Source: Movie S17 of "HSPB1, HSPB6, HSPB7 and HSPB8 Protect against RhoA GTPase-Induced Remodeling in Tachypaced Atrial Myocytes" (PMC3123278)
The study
The authors use HL-1 cells, a mouse atrial myocyte line, as a culture model of atrial fibrillation. They pace the cells electrically at a fast rate (4 Hz, "tachypacing") or a normal rate (1 Hz), overexpress human small heat shock proteins (HSPB1 to HSPB10), and examine calcium signals, actin and RhoA activity.

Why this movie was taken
It belongs to a set testing whether any effect of overexpressed HSPB proteins depends on the cells' own HSPB1. These cells are the mock-treated counterpart of the HSPB1 siRNA cells: mock construct for 5 days, HSPB8 plasmid added 24 h before pacing, then 8 h at 4 Hz. They were loaded with the calcium dye Fluo-4 (green, brighter when calcium rises). Single panel, live spinning-disc confocal, 40x objective, 37°C; the methods say recordings were made during 1 Hz stimulation. The caption gives 2 ms between images, but no clock or scale bar is visible in the frames supplied, so the true duration is uncertain.

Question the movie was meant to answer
Does calcium in these cells change over time, by how much, how regularly, and in which cells?

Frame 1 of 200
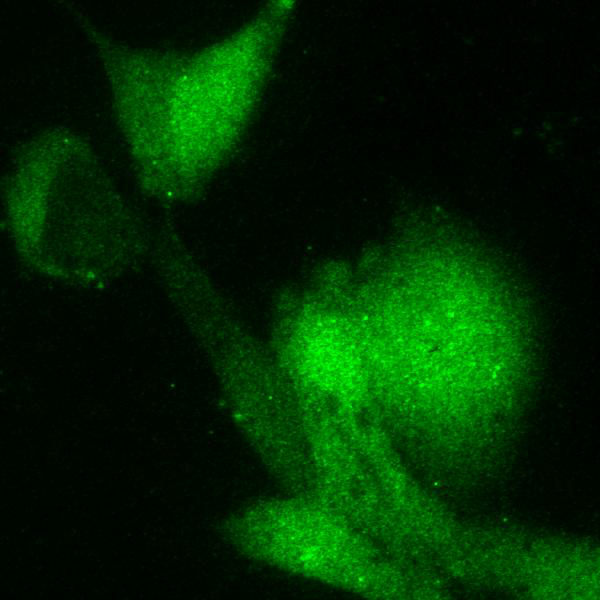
These HL-1 atrial myocytes are built to turn each electrical stimulus into a brief, cell-wide calcium pulse. In atrial myocytes generally, depolarisation opens L-type channels, and the entering calcium triggers ryanodine receptors to release much more from the sarcoplasmic reticulum. SERCA and the sodium-calcium exchanger then clear it, and gap junctions can pass the excitation to neighbours. Sustained fast pacing is known to weaken this cycle, through loss of L-type current and contractile damage. Here the cells carry extra HSPB8, keep their own HSPB1 (mock construct) and have had 8 h at 4 Hz, so the test is whether they still produce large, regular transients.

Fluo-4 fills every cell diffusely, with no wavefront or local release site evident, but one frame cannot separate rest from a transient's peak or decay. The spindle-shaped myocytes overlap and probably touch, so coupling is possible, while the angular cell is stretched between thin processes. The large, rounded cell with a lobed margin is bright, perhaps because it is thick, contracted or stressed; the cell with a bright crescent around a dim interior is much fainter. Because Fluo-4 is single-wavelength, such differences also reflect dye loading and thickness, so each cell must be judged against its own later signal.

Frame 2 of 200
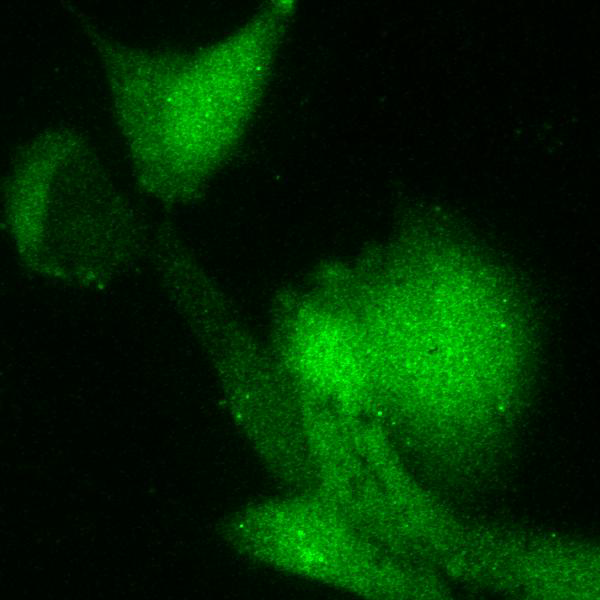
The myocytes show no clear calcium release across this single interval. Fluo-4 holds nearly the same level in every cell, and the slight dimming of the large rounded cell and the spindle-shaped cells beneath it is no greater than the frame-to-frame flicker I would expect. The isolated bright points that come and go are only a few pixels wide and also occur outside the cells, so they look like detector noise rather than calcium sparks.

This argues against a steep, synchronous upstroke right now, but not against working calcium handling. If frames really are 2 ms apart, a transient that typically rises over tens of milliseconds and decays over hundreds would barely move in one step. The cells could be at diastolic rest, near a peak or in slow decay. No cell visibly shortens, and the bright and dim cells keep their ranking, which fits differences in dye loading or thickness as well as in calcium.

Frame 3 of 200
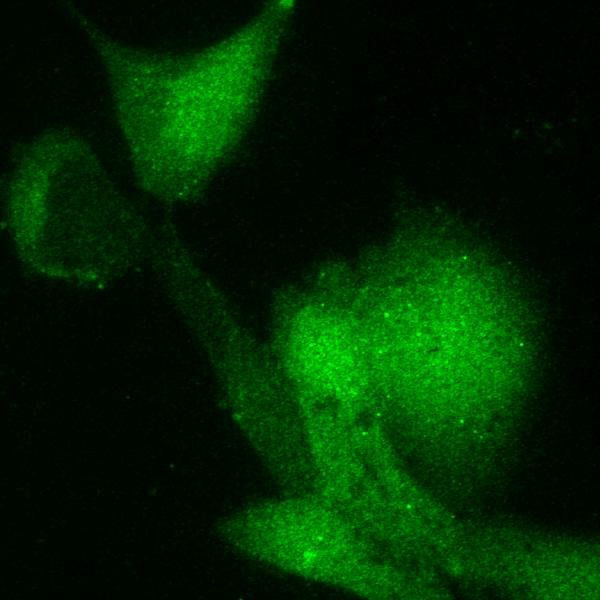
The myocytes are probably at the very start of a calcium release rather than relaxing from an earlier one. Most of the field dims again by about the same fraction, including the angular cell, the spindle's broad end and the centre of the rounded cell, and such a shared loss fits lamp or disc flicker better than calcium removal. The spindle's shaft does not follow: its Fluo-4 holds or gains slightly while its neighbours dim, so allowing for the flicker its calcium has risen by roughly a tenth. The rounded cell's lower margin and the crescent cell's dim interior dim less than their neighbours, which points the same way but is close to the noise.

An early rise in the thin shaft would fit L-type entry beginning to open ryanodine receptors where there is much membrane for little cytoplasm, though this is a guess from a single interval.

The spindle and its neighbours barely move. The dye-poor gaps along the spindle and the tip of the spindle below shift by no more than the scatter between frames, so neither lengthening nor contraction can be claimed yet.

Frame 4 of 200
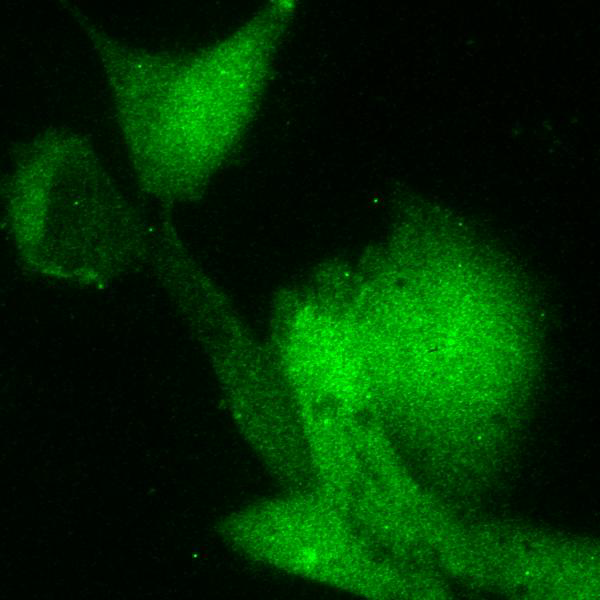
The myocytes are now releasing calcium together, and this frame lies about half-way up the first transient. Fluo-4 rises in every cell in one step. Allowing for a flicker shared by the whole field, the gain is about a fifth at the rounded cell's margin and in the slender cell's upper part, about a seventh in the spindle's shaft and the crescent cell's dim interior, and only a few percent in the angular cell, the bright crescent and the spindle's broad end. It is diffuse, without a visible wavefront or lasting bright spots, as expected if many ryanodine receptor clusters open almost together, though one interval could miss a fast wave.

No cell has clearly failed to respond. The brightest, most rounded regions change least as a fraction, perhaps because they are thick or hold much dye in compartments that sense the release weakly. Shared excitation through gap junctions could explain the common timing, but so could the pacing field.

The rounded cell's lobed margin sharpens as its cytoplasm brightens, so a small focus change may add to the signal. The spindle shows little clear shortening. A peak and decay have yet to be seen.

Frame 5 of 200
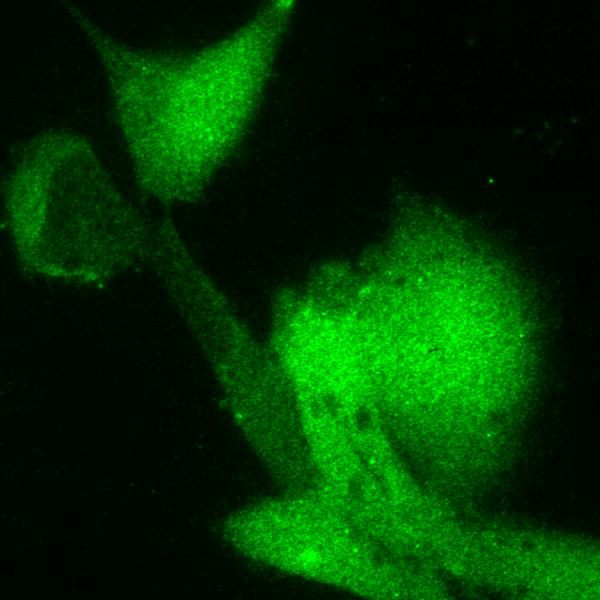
The myocytes' calcium is still rising and now approaches the top of the first transient. Fluo-4 gains again in every cell, by about a tenth in the spindle's shaft and the slender cell, slightly more in the crescent cell's interior and at the rounded cell's margin, and by about three to seven percent in the angular cell and the bright centres of the rounded and lower spindle cells. Flicker shared by the field exaggerates the step, but the difference between regions cannot come from flicker. The signal stays diffuse, with no front crossing any cell, which fits near-synchronous release from many sites.

The spindle's broad end seems to widen toward the slender cell, mostly because the thin cytoplasm along its edge fills with signal. The edge itself moves very little, and the dye-poor pockets and the tip of the spindle below stay in place within the scatter between frames. Any contraction is therefore small, perhaps because the cells are held by the substrate and each other or because their contractile apparatus is weak. The pockets stand out more sharply, as expected when the cytoplasm around them brightens; a focus change may add. No peak has appeared yet.

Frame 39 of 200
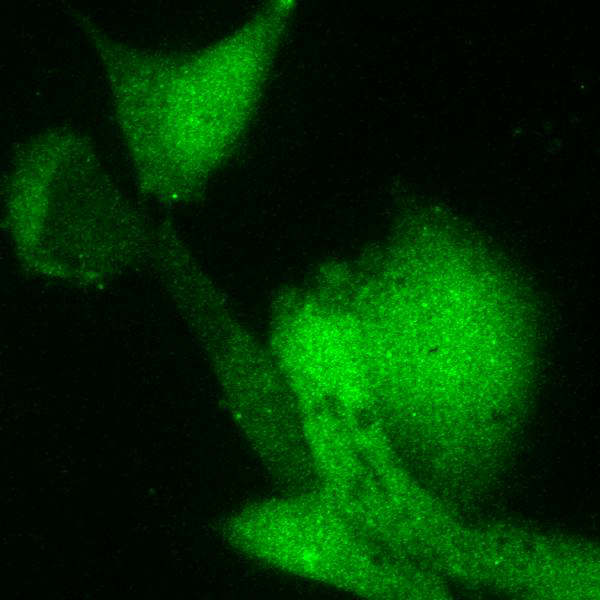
The myocytes clear calcium from the first beat and then release it again, all together. Fluo-4 falls gradually to a resting level near frame 31, climbs to its peak in about four frames with the half-way point at frame 34, and has just passed the peak at frame 39. Release is therefore fast and removal slow, as expected when ryanodine receptors empty the store abruptly and SERCA and the sodium-calcium exchanger work against the load. The two upstrokes are about 30 frames apart. If one beat follows each 1 Hz stimulus, frames are about 33 ms apart, the rise takes roughly 0.1 s and the fall most of the second. The faster ripple of about four frames is field-wide flicker.

Every cell takes part. Fluo-4 rises by about half in the spindle's shaft and over a third in the slender cell's upper part and the crescent cell's dim interior, but by only a fifth or less in the rounded cell's centre, the spindle's broad end and the angular cell.

The slender cell's lower body behaves differently: it holds its calcium signal high through most of the first decay, and rests about a tenth above its starting level before the second beat. It may be clearing calcium poorly, though dye or focus changes there cannot be excluded. The other cells return close to their earlier rest, so they show no overload.

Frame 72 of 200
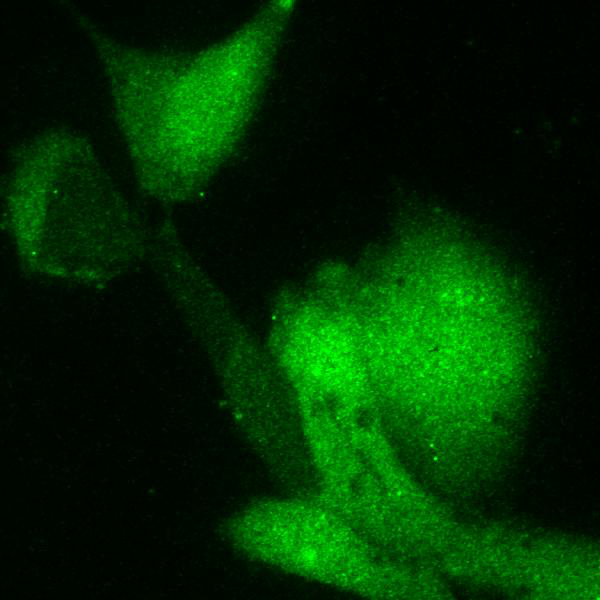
The myocytes complete the second decay and fire a third calcium transient much like the one before. Fluo-4 in the spindle, rounded, crescent and lower spindle cells returns almost to its earlier rest by about frame 61, rises to a peak within about four frames around a half-way point at frame 64, and at frame 72 is about a quarter of the way down in most of them. The sarcoplasmic reticulum therefore refills enough between beats to support a release of nearly the same size, about half again above rest in the spindle's shaft.

The angular cell follows at the same time with its usual small fractional rise. The crescent cell's dim interior brightens by about a third and the slender cell's upper part by about two fifths, so these faint cells respond as strongly as the bright ones; they only look quiet because they hold little signal.

The slender cell's lower body now gives up its raised level, resting about a fifth lower than before the second beat. Because its neighbours keep their resting level, general bleaching is an unlikely cause, and a slow fall in that cell's own calcium, dye or focus is more likely.

The spindle's dye-poor pockets persist through rise and fall, so they are probably vacuoles or organelles, not local calcium events.

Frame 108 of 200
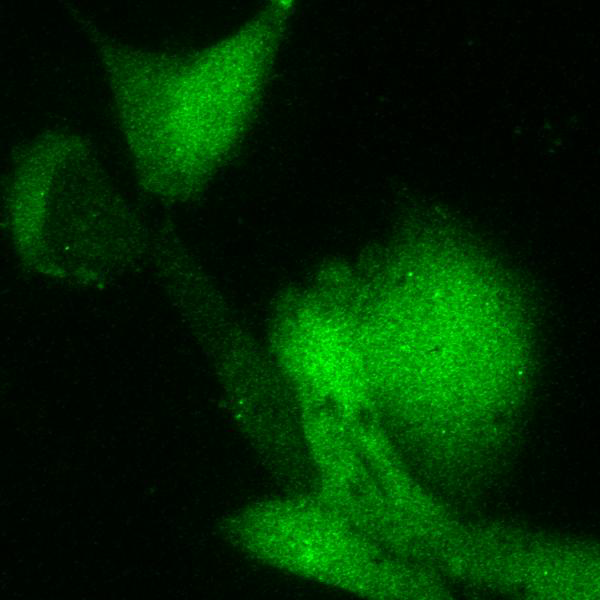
The myocytes clear the third beat and release calcium a fourth time, again in step and again about 30 frames after the last upstroke. Fluo-4 reaches rest near frame 92, passes half-way up at frame 94, peaks near frame 97, and at frame 108 about half of the rise is left in most cells. The sharp rise and long fall repeat faithfully, so release stays abrupt and reuptake by SERCA with extrusion by the sodium-calcium exchanger stays the slow step. Resting and peak levels in the spindle and rounded cell match those of the previous beat within a few percent, giving no sign of progressive calcium loading or store depletion.

The slender cell's upper part has already lost about three quarters of its rise by frame 108, ahead of all its neighbours, which suggests faster clearance there, perhaps because the cell is thin. Its lower body sheds a further tenth of its resting signal and is now close to a steady level, about three tenths below its rest before the second beat. The angular cell still rises least as a fraction.

The slit between the spindle's arms looks clearer or fainter with the brightness of the cytoplasm around it; it hardly changes position, so it gives no useful reading of relaxation.

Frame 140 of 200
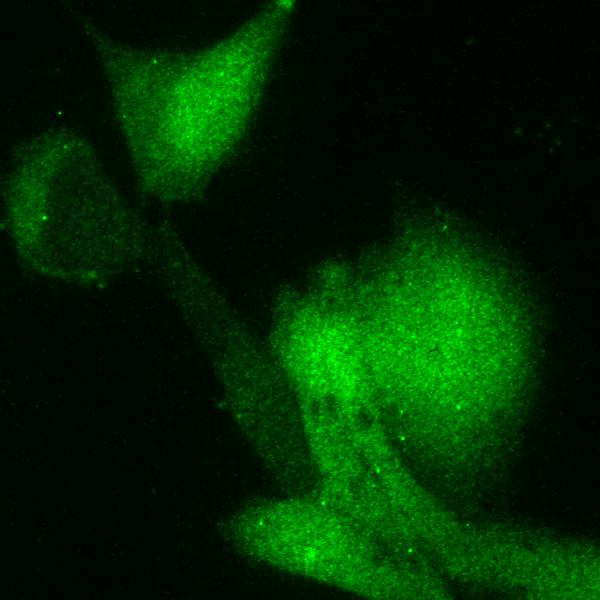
The myocytes fire a fifth calcium transient with the same timing and size as the earlier ones. Fluo-4 settles to rest near frame 122, passes half-way up near frame 124, peaks at about frame 127 and is past half-decay in most cells at frame 140. The shaft of the spindle again rises by nearly half, the rounded cell's centre by under a fifth, and the rounded cell's thin margin by more than half. SERCA and the sodium-calcium exchanger therefore still remove nearly what each beat releases.

The difference between margin and centre is a stable feature, since it repeats on each beat. Thick or nuclear regions would dilute the fractional change, so it need not mean weaker release from the store in those places.

The crescent cell's dim interior rises by over a third and the slender cell's upper part by nearly half, both in step with the group. The slender cell's lower body now rests where it did on the previous beat, so its earlier slow fall has stopped.

The spindle's dye-poor pockets keep their places while the cytoplasm around them brightens and dims. Contraction is thus hard to see even when calcium is high, and changes in their sharpness mainly follow contrast and flicker.

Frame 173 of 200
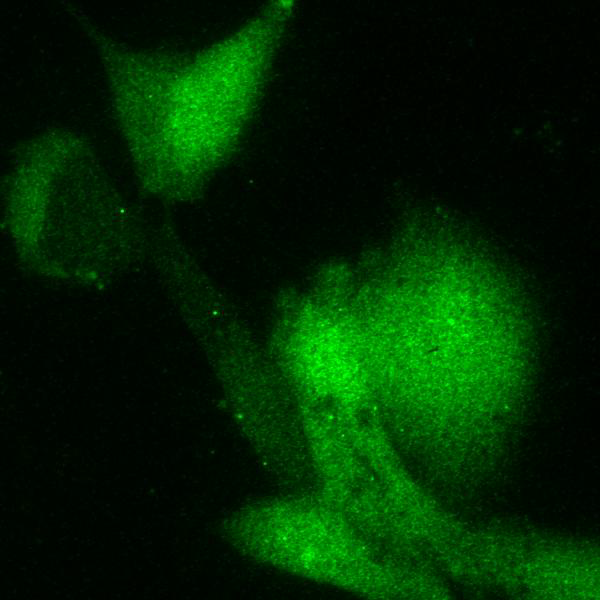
The myocytes clear the fifth beat and fire a sixth, with no loss of rate or strength. Fluo-4 reaches rest near frame 152, passes half-way up at frame 154, peaks around frame 157 and at frame 173 has lost most of its rise in the thinner regions, with under a fifth left in the spindle's shaft and the crescent cell's interior. Six beats have now followed one another at close to 30-frame intervals, as expected if each stimulus captures the whole group.

The spindle's broad end stays the brightest part of that cell, but it responds less than the shaft: it rises by about a fifth against nearly half, slightly later, and holds its signal longer. An oval, dye-rich region that lags and falls slowly may be the nucleus, where calcium enters mainly by diffusion from the cytoplasm; in rat ventricular myocytes nuclear transients are delayed and decay more slowly (PMC6373492). The bright ovals in the angular and lower spindle cells, which also change little, may be nuclei too, although thickness could contribute.

The slender cell's lower body now rests slightly above its previous level and the angular cell a little above its early one. These drifts are only a few percent and do not suggest overload.

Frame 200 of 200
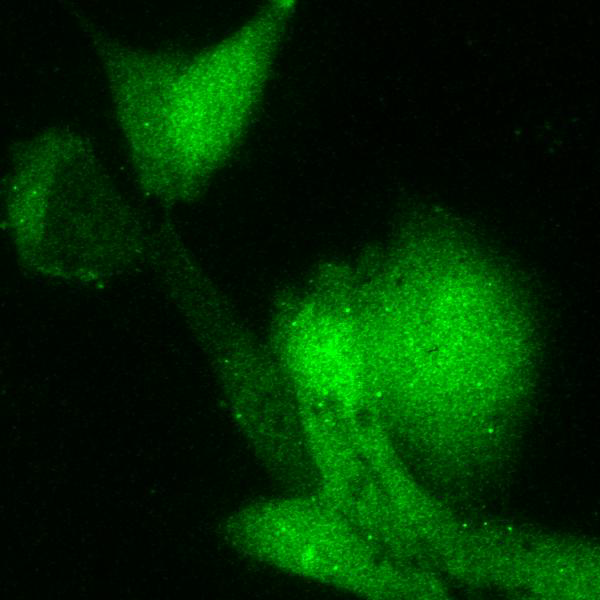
The myocytes complete one more calcium transient and the recording ends during its decay. Fluo-4 reaches rest near frame 181, passes half-way up near frame 184, peaks at about frame 187 in every cell and at frame 200 still has roughly half of its rise left in most of them. The brief dip and rebound in the last few frames is shared flicker, not another beat.

This seventh upstroke is as strong as the others: the spindle's shaft again gains about half, the crescent cell's interior and slender cell's upper part brighten by two fifths or more, and the rounded cell's centre by under a fifth. Refilling of the sarcoplasmic reticulum has therefore kept pace with release, without rundown, dropped beats or alternation between large and small transients. Most cells also return to nearly the same resting level from beat to beat. Exceptions are the slender cell's lower body, which ends well below its early level, and the angular cell, which rests about five percent higher than early on.

Persistent, regular cycling fits the idea that HSPB8 preserves calcium handling while the cells keep their own HSPB1, but the fractional rises are modest and this movie alone cannot show protection. That needs paced cells without HSPB8, and the HSPB1-siRNA counterpart to test dependence.

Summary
These paced atrial myocytes release calcium in a sudden, regular pulse and then clear it slowly, and every cell in view takes part. Seven transients cross half-height near frames 4, 34, 64, 94, 124, 154 and 184. Each rises in about three to four frames, peaks, and falls by half about nine frames later. A faster ripple of about four frames, alike in all cells, is illumination or disc flicker.

If one pulse follows each 1 Hz stimulus, frames are about 33 ms apart and the movie lasts about 6.7 s; 2 ms spacing would imply an implausible 17 beats per second. On that clock the rise takes about 0.1 s and the half-fall about 0.3 s. The steep upstroke fits triggered ryanodine-receptor release, and the long fall fits removal by SERCA and the sodium-calcium exchanger. Movement is barely visible: the spindle's edge shifts very slightly at each beat and its pockets keep their places, so the apparent bulging is mostly thin cytoplasm lighting up.

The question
Largely answered for this movie. Calcium changes over time, very regularly: the six intervals are each close to 30 frames, with no dropped beats and no rundown. Fluo-4 rises above rest by about 45 to 50% in the spindle's shaft, about 55 to 60% at the rounded cell's thin lower margin, 30 to 40% in the crescent cell's dim interior, 40 to 50% in the slender cell's upper part, about 20% in the rounded cell's centre and the spindle's broad end, and 10% in the angular cell's bright part. All regions rise within about a frame of each other.

Amplitudes repeat within several percent. Most resting levels are steady, but the slender cell's lower body starts with a raised signal that falls by about 30% between frames 31 and 92, then partly recovers.

Compared with the same study's other recordings, measured in the same way, the typical rise here (about 30%) resembles that of tachypaced cells without HSPB8 (30 to 35%), and is below the HSPB1-siRNA counterpart (about 45%), another HSPB8 recording after tachypacing (nearly 60%) and the 1 Hz control (about 160%). These are single fields with different cells and unknown display scaling, so they neither show nor exclude protection, and give no hint that losing HSPB1 weakens the response.

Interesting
1. Clearance seems slow. The signal falls by half about nine frames after its peak, against about six in the 1 Hz control and eight to ten in three other tachypaced recordings, including HSPB8 ones. Tachypacing may leave SERCA weak, or the dye may prolong the signal. The slow fall is clear, its cause is not. Compare caffeine pulses and SERCA inhibition with a calibrated dye.

2. Alternate beats look unequal by eye, but the flicker explains this: one beat lasts about seven and a half flicker cycles, so neighbouring upstrokes meet opposite phases. After allowing for it the beats are equal, with no alternans at this rate. Recording at faster pacing with steady illumination would test the limit.

3. The bright ovals in the spindle, angular and lower spindle cells change least; in the spindle the oval also rises slightly later and falls more slowly than the shaft. They may be nuclei, whose calcium follows the cytoplasm by diffusion (delayed, slower nuclear transients in rat ventricular myocytes, PMC6373492), or simply thick. The crescent cell's dim interior shows a larger fractional transient than its bright crescent, so it is more likely thin cytoplasm than a dye-excluding nucleus. Co-stain nuclei and collect z-stacks.

4. The slender cell's early raised level is confined to that cell, so it could be delayed clearance in one cell or local dye or focus change. A ratiometric dye would separate these.

